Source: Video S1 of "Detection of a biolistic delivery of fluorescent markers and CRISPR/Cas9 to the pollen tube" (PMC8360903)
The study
The authors shoot DNA-coated gold particles (0.6 µm) into pollen, mainly of tobacco species, and use fluorescent reporters to test whether plasmids, including CRISPR/Cas9 plasmids, can be introduced and expressed without Agrobacterium or tissue culture.

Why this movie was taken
An introduced gene must be transcribed and translated before it can act, so living Nicotiana benthamiana pollen was filmed in vitro on agarose germination medium after bombardment. Two plasmids are reported, both driven by the Arabidopsis UBQ10 promoter: tdTomato (magenta, not targeted to the nucleus) and H2B-mClover (green, histone-fused, a nuclear marker). Single panel; fluorescence appears merged with bright-field, in which pollen grains and pollen tubes are seen. According to the legend, arrows mark mClover in the nucleus and arrowheads the pollen tube tip. The printed clock is hours:minutes after bombardment, 02:15 to 07:15; 21 frames, so about 15 min apart if evenly spaced. No scale bar is visible in the two frames checked.

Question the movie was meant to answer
Does fluorescence from either introduced reporter become detectable in the bombarded pollen during filming, and if so when and where?

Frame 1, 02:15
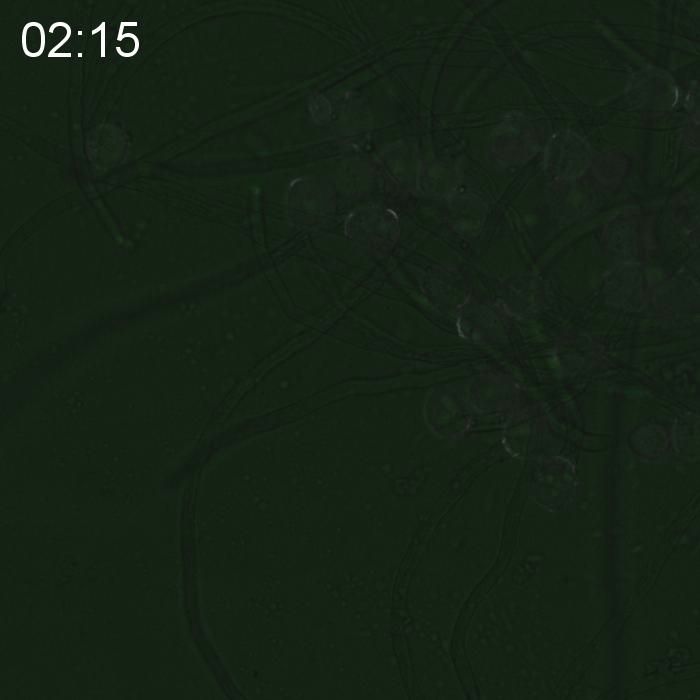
Each *Nicotiana benthamiana* pollen grain is a large vegetative cell enclosing a smaller generative cell, as is known for tobacco pollen. After germination, the vegetative cell builds a tube by tip growth: actin-guided vesicles deliver membrane and wall material to the apex, while the vegetative nucleus and the generative cell, which later divides into two sperm, travel inside. The experiment asks whether DNA carried in on gold can use this cell's expression machinery. A particle must enter without killing the cell, and its plasmid must reach a nucleus and be transcribed from the UBQ10 promoter. H2B-mClover should then collect in chromatin, whereas tdTomato should spread through the cytoplasm.

At 02:15 many grains have already germinated, and their tubes reach many grain diameters across the medium, so much of this population is vigorous enough to germinate and grow. One frame cannot show which tubes are still elongating. No cell shows convincing expression of either reporter: there is no distinct mClover-labelled nucleus and no tube filled with tdTomato. The weak patches in grains and at some tube ends emerge only with strong brightening and are probably autofluorescence or background. Plasmids may be absent from these cells, or present with too little mature protein yet to detect.

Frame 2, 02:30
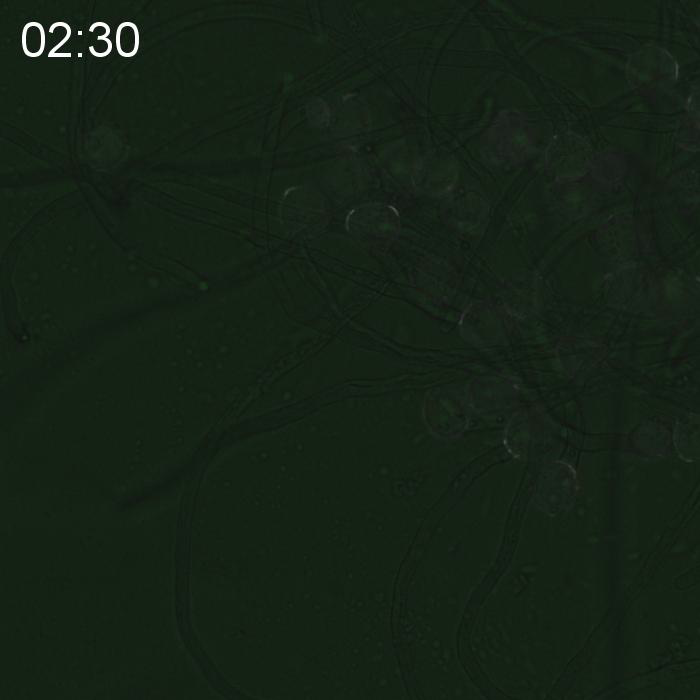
The tubes are actively elongating, which settles what one frame could not: these vegetative cells still have working tip growth a quarter of an hour later. The tube passing the isolated grain has advanced by about two grain diameters, another beside the cluster by about two and a half, and an out-of-focus tube by roughly one. Where the tubes can be followed, the older shank stays largely in place while new length appears at the apex. That fits vesicle delivery and yielding of soft new wall at the tip, driven by turgor, although the vesicles are not resolved.

Neither reporter is convincingly expressed. Faint glints sit at the ends of several tubes and accompany advancing tips, so they are more likely refraction or autofluorescence than nuclear H2B-mClover. One grain in the cluster has a slightly stronger compact spot than before, worth following, but it is no stronger than the glints elsewhere and could reflect focus. No tube has filled with tdTomato.

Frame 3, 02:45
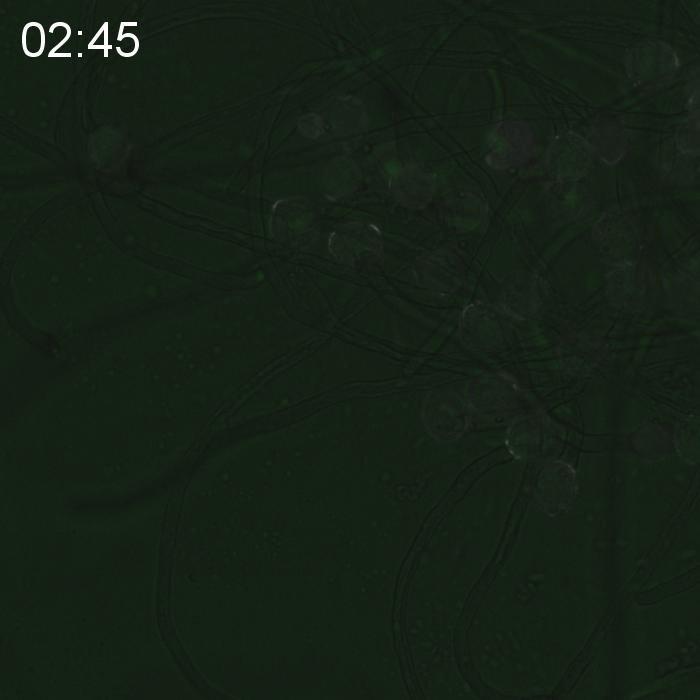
Tip growth continues in several tubes, so their vegetative cells still have the turgor, energy supply and secretion needed to add wall at the apex. The tube running past the isolated grain advances by about one and a third grain diameters, the out-of-focus tube below it by roughly one, and another enters at the lower edge of the cluster. The first seems slower than in the previous interval, but curvature or growth out of the focal plane could account for that.

Some central grains move by up to about half a diameter while the isolated grain and the lowest grain hardly shift, so this is local rather than stage drift. Elongating tubes probably push them.

One ungerminated-looking central grain may be starting to make tdTomato: it was level with its neighbours at 02:15 and is now slightly brighter in that signal than any other grain, though the lead is small and focus could contribute. H2B-mClover is not convincing anywhere. The diffuse patch on this grain's edge lies where another cell's tube end meets it, and similar patches sit beside other grains. The glint at the tube tip again travels with the apex, which argues against a nucleus. No tube fills with tdTomato.

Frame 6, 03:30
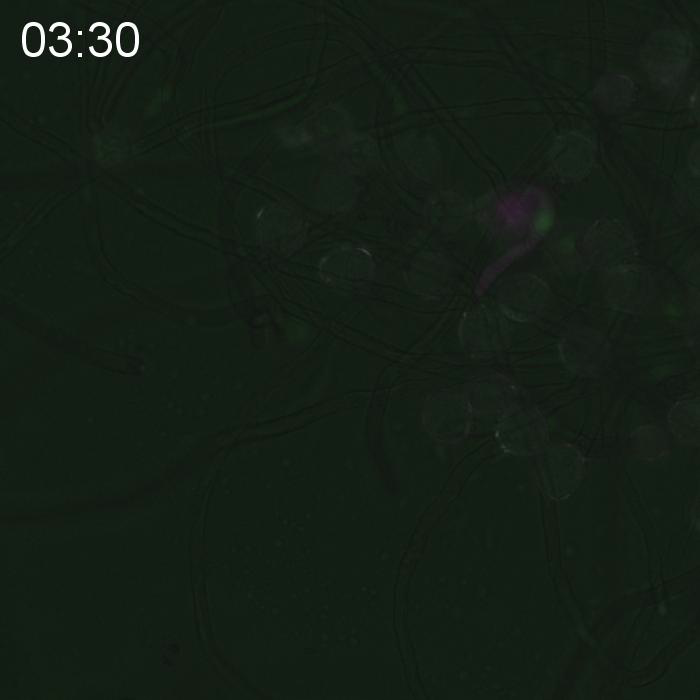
One vegetative cell has begun making both introduced reporters, and the same cell is germinating, so expression has not prevented tip growth. The central grain's tdTomato is about twice the signal of any other grain at 03:00 and keeps rising. By 03:15 a short tube has emerged, and by 03:30 it extends nearly two grain diameters, with tdTomato in both grain and tube, as expected for a protein free in the cytoplasm. The stronger signal in the grain may simply reflect its greater thickness.

H2B-mClover is now concentrated in a compact spot near the grain–tube junction, with about twice the contrast of any other spot in the field. A weaker spot within the grain at 03:00 was no stronger than the usual glints, so 03:30 is the first secure detection. The spot fits histone incorporation into chromatin, probably in the vegetative nucleus moving toward the tube, though the generative nucleus cannot be excluded. Both plasmids must have entered this cell, perhaps on one particle. Neighbouring grains show no comparable pair of signals, so expression is rare here.

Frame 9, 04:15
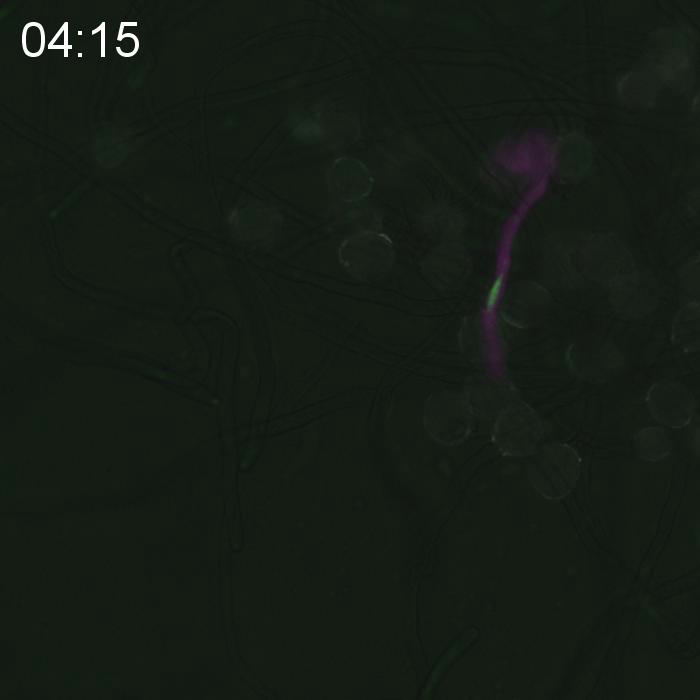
The expressing vegetative cell is moving a labelled nucleus out of its grain and into the growing tube. The H2B-mClover body stays at the grain–tube junction until 03:45, so it first falls about three grain diameters behind the tip; it then enters the tube by 04:00 and by 04:15 has closed the gap to just under two. It also becomes a spindle lying along the tube. This supports a nucleus, most likely the vegetative one, since H2B made in this cytoplasm should be imported there; the generative nucleus lies behind its own membrane. In Arabidopsis pollen, microtubules with kinesins steady the vegetative nucleus's forward movement, and actomyosin streaming also moves it (PMC11211427), so cytoskeletal transport is probable here.

The tube more than doubles in length. Its tip advances about one and a half to two grain diameters, and the rest comes from the grain shifting backward by about one, probably pushed as the tip meets resistance. tdTomato strengthens along the tube, consistent with continued synthesis and maturation, although better focus may contribute, as it may for the brighter mClover. No other cell shows convincing expression.

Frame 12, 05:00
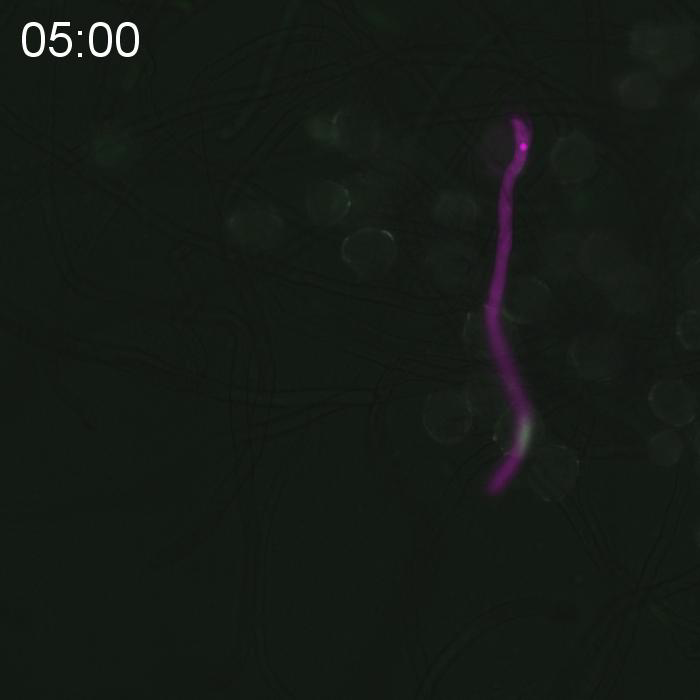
The expressing vegetative cell keeps extending its tube fairly steadily while its nucleus follows in an uneven run, so nuclear transport is not rigidly tied to tip growth. The apex adds roughly one grain diameter every 15 minutes. The H2B-mClover spindle barely advances by 04:30 and falls further behind; it then speeds up, covering about two diameters in the last step, and by 05:00 it sits closer to the tip than at 04:15. That pattern favours active, probably cytoskeletal, movement over passive carriage. The nucleus looks paler only because more tdTomato now overlaps it: mClover blurs at 04:45, but its total is higher at 05:00 than at 04:15, so histone is not being lost.

The older bend in the shank stays in place while the tip turns beside other grains, perhaps deflected by them.

tdTomato strengthens along the tube but fades over most of the grain. The tube's base arches over the grain's far edge and runs back beside it, so the bright strip there is probably folded tube rather than cytoplasm left inside. Cytoplasm may be moving forward as vacuole fills the grain, although refocusing could contribute. A compact tdTomato spot on this base, a blurred bulge at 04:45 and sharp by 05:00, is unexplained, possibly an aggregate. No other cell convincingly expresses either reporter.

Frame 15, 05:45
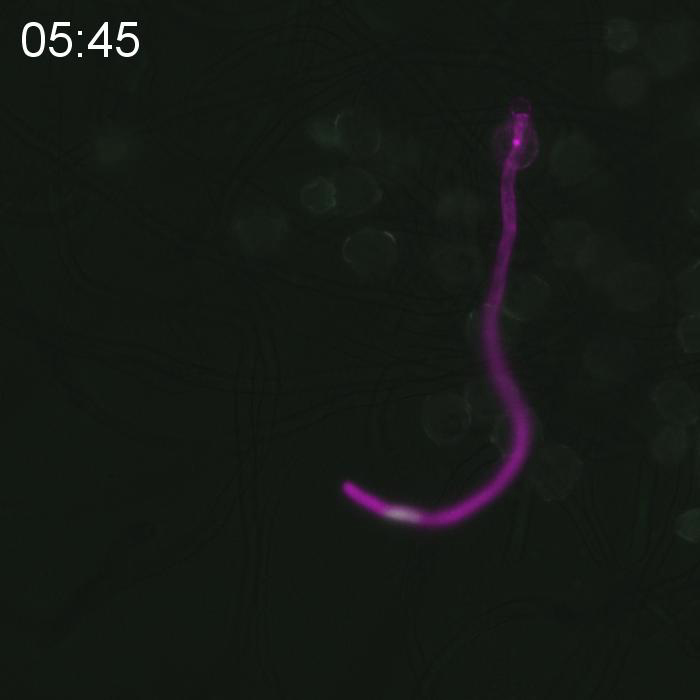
The expressing vegetative cell is growing faster and concentrating bright cytoplasm toward its growing end while the labelled nucleus keeps travelling with it. The tube gains well over three and a half grain diameters, its steps rising from about one diameter per 15 minutes to one and a half by 05:45. The H2B-mClover spindle lags slightly, then closes the gap, ending about as far behind the apex as at 05:00. Its loose tracking still fits cytoskeletal transport. It remains the only labelled nucleus, so no generative nucleus can be identified.

The apex curves into a hook and keeps turning after clearing the grains, so contact alone is unlikely to explain this bend; the site of secretion probably shifts across the tip.

tdTomato is strong toward the tip, while the grain keeps only a faint rim around a dark interior. Vacuole expansion behind advancing cytoplasm is plausible, although the front has also come into sharper focus. The grain shifts beneath the tube base, which now crosses its middle, and from 05:15 a faint labelled knob projects beyond the grain's far edge, probably the fold of that base. The compact spot stays there, unlike the moving nucleus. No other cell convincingly expresses either reporter.

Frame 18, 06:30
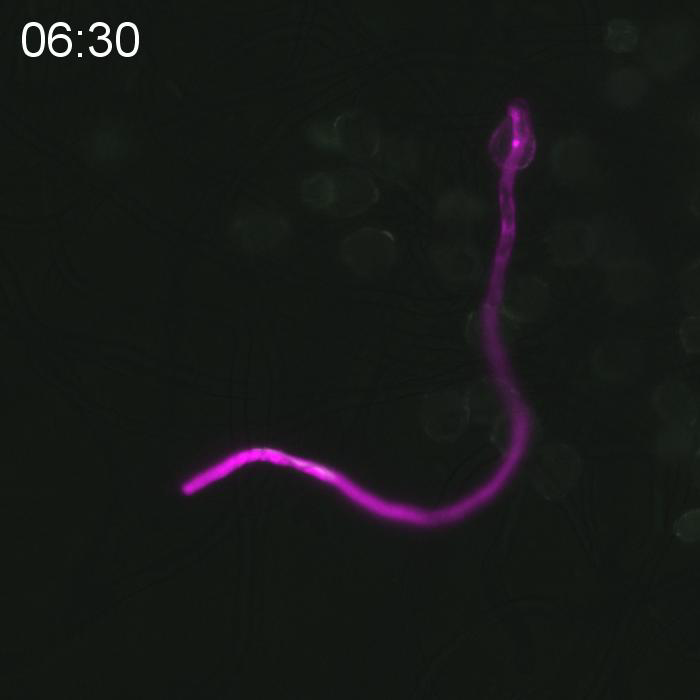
The expressing vegetative cell keeps elongating steadily while its nucleus moves in bursts and then stretches, strengthening the case that transport and tip growth are only loosely coupled. The apex adds about one and a third grain diameters every 15 minutes. The H2B-mClover body barely moves by 06:00, then covers about one and a half diameters by 06:15. By 06:30 its leading end has advanced roughly another diameter, keeping pace with the tip, while its trailing end has hardly moved. The body therefore doubles in length to over two grain diameters and thins, and its centre ends about twice as far behind the tip as at 05:45. Its total mClover changes little, which fits one deformable nucleus being drawn out rather than a second one appearing. Pull at the front, probably cytoskeletal, against resistance behind is plausible.

The tip does not continue the hook: it reverses its turn near crossing tubes, so the secretion site has probably shifted again, perhaps with contact contributing.

tdTomato brightens and looks streaky in the front, while dark gaps open in the shank near the grain, consistent with vacuoles behind dense cytoplasm. Signal in the grain's rim and tube base also strengthens, so cytoplasm has not simply drained forward. No other cell convincingly expresses either reporter.

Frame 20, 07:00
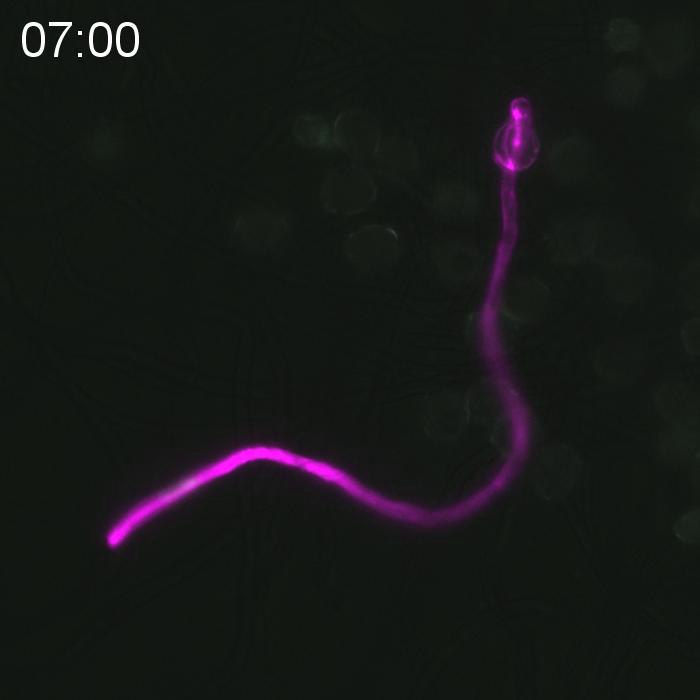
The expressing vegetative cell moves its nucleus forward in another burst while tip growth continues. The tube gains slightly more than one grain diameter by 06:45 and somewhat less by 07:00. The H2B-mClover body passes the bend and its centre covers more than two diameters in the first step, shortening its lag behind the tip by about a third; afterwards it roughly keeps pace. The long streak at 06:30 is a compact spindle again by 06:45, about half as long, so the trailing end has caught up with the leading one; its length then holds. This recoil supports a deformable nucleus being pulled forward, with cytoskeletal force likely. mClover is about a third weaker at 07:00, with the body softer-edged, which may be defocus.

tdTomato intensifies from the bend to the apex, reaching the display's upper limit in places so that further increase is hidden, while the curve behind dims. This is consistent with dense cytoplasm advancing with the growing end, though focus may contribute. The grain's rim and tube base also brighten, with clumps including the persistent compact spot, so substantial cytoplasm remains behind. No other cell convincingly expresses either reporter.

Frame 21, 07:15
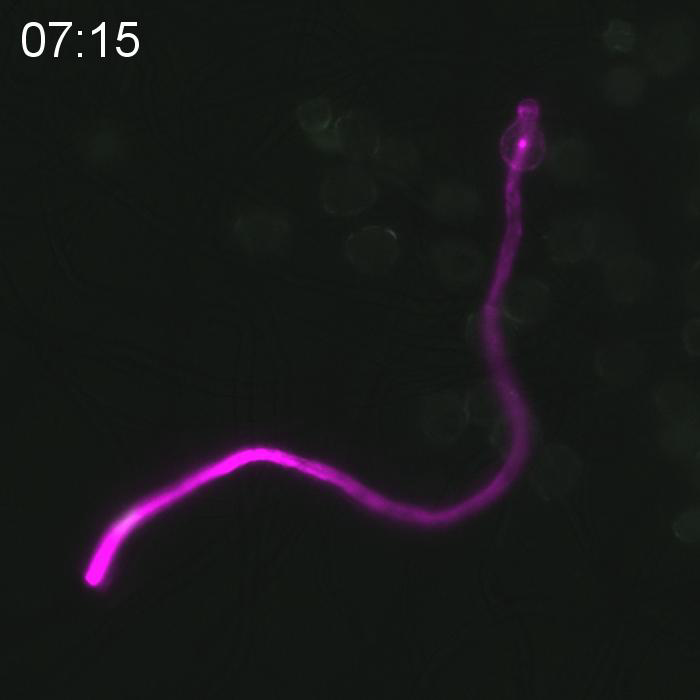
The expressing vegetative cell is still elongating as filming ends, and its nucleus is again moving faster than the tip. The apex adds about one grain diameter while turning more sharply, in open medium with no grain at the bend, so a shift in the secretion site is more likely than deflection. The H2B-mClover body covers nearly one and a half diameters, shortening its lag by about a fifth, and becomes shorter and broader. This fits a deformable nucleus under varying, probably cytoskeletal, pull.

tdTomato strengthens in the front, while streaky dark gaps spread behind the older bend, consistent with vacuoles replacing dense cytoplasm there. The grain's rim and tube base dim again, so their brightening at 07:00 was probably largely focus; the compact spot persists.

Both reporters therefore became detectable in one cell, tdTomato by about 03:00 and nuclear mClover by 03:30, and this cell grew for roughly four more hours. No other cell convincingly expresses either. Expression after bombardment is possible but rare in this field, and the movie does not test gene editing.

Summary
Pollen tubes grow at their tips, where secretion adds wall and turgor extends it, while the nuclei travel inside the tube. At 02:15 many grains already had long tubes, and by 02:30–02:45 several were visibly elongating without convincing reporter expression. One late-germinating grain then began using the introduced DNA. Its tdTomato was marginally above every other grain at 02:45 and recognisable by 03:00, a short tube emerged by 03:15, and a compact H2B-mClover body lay near the grain–tube junction by 03:30. This body, probably the vegetative nucleus, entered the tube by 04:00 and followed the tip in uneven bursts, probably driven by the cytoskeleton; at 06:30 it stretched to about twice its length and by 06:45 was compact again. The tube added between one and one and a half grain diameters per 15 minutes through most of the film, and turned several times. tdTomato filled the tube and became strongest toward the apex, while streaky gaps opened behind, consistent with vacuoles replacing dense cytoplasm; changes in focus also affected brightness. The cell was still elongating at 07:15, so expression was compatible with about four hours of growth.

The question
Yes: both reporters became detectable in one cell. tdTomato was faint by 03:00, perhaps 02:45, and clear in grain and tube by 03:30. H2B-mClover was distinct near the grain–tube junction at 03:30, then moved within the tube through 07:15. Frames 05:00, 06:30 and 07:15 show tdTomato throughout the tube and mClover behind its tip. The movie clearly answers whether, when and where signal appears in this field, but only partly addresses the wider issue. It shows one expressing cell, gives no reliable efficiency, and has no unbombarded control or independent nuclear stain. Another movie from the paper also follows a tube with a labelled body just behind its tip, from 08:30 to 12:00, but many other grains there carry signal in the mClover channel, so a bright spot alone is weak evidence. Detection also lags transcription, and gene editing is not tested.

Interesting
1. The expressing grain germinated after many neighbours. Bombardment may have delayed it, or late grains may tolerate or express DNA better. Chance is equally possible, so confidence is low. Compare germination times of many expressing, non-expressing and mock-bombarded grains.

2. The mClover-labelled nucleus stalled, surged and changed shape while the tip advanced more steadily. At 06:30 its front kept pace with the tip while its rear stayed put, then the rear caught up. Transport and growth may be only loosely coupled; Arabidopsis tubes can even keep growing with their nuclei held back (PMC8062503), and there microtubules, kinesins and actomyosin streaming all influence nuclear movement (PMC11211427). I am confident of the uneven movement and stretching, but not of the mechanism or the nucleus's identity. Film faster in three dimensions with a DNA stain and generative-cell marker, and apply low doses of actin or microtubule inhibitors.

3. A compact tdTomato spot persisted near the grain from about 05:00, and from 05:15 a labelled knob projected from the side opposite the main tube. The spot could be an aggregate or trapped cytoplasm. The tube base was seen arching over that edge of the grain at 04:30–04:45, which favours a folded base for the knob over an arrested second outgrowth. Confidence is moderate for the fold and low for the spot. Use confocal stacks, wall staining, photobleaching and gold-particle imaging.

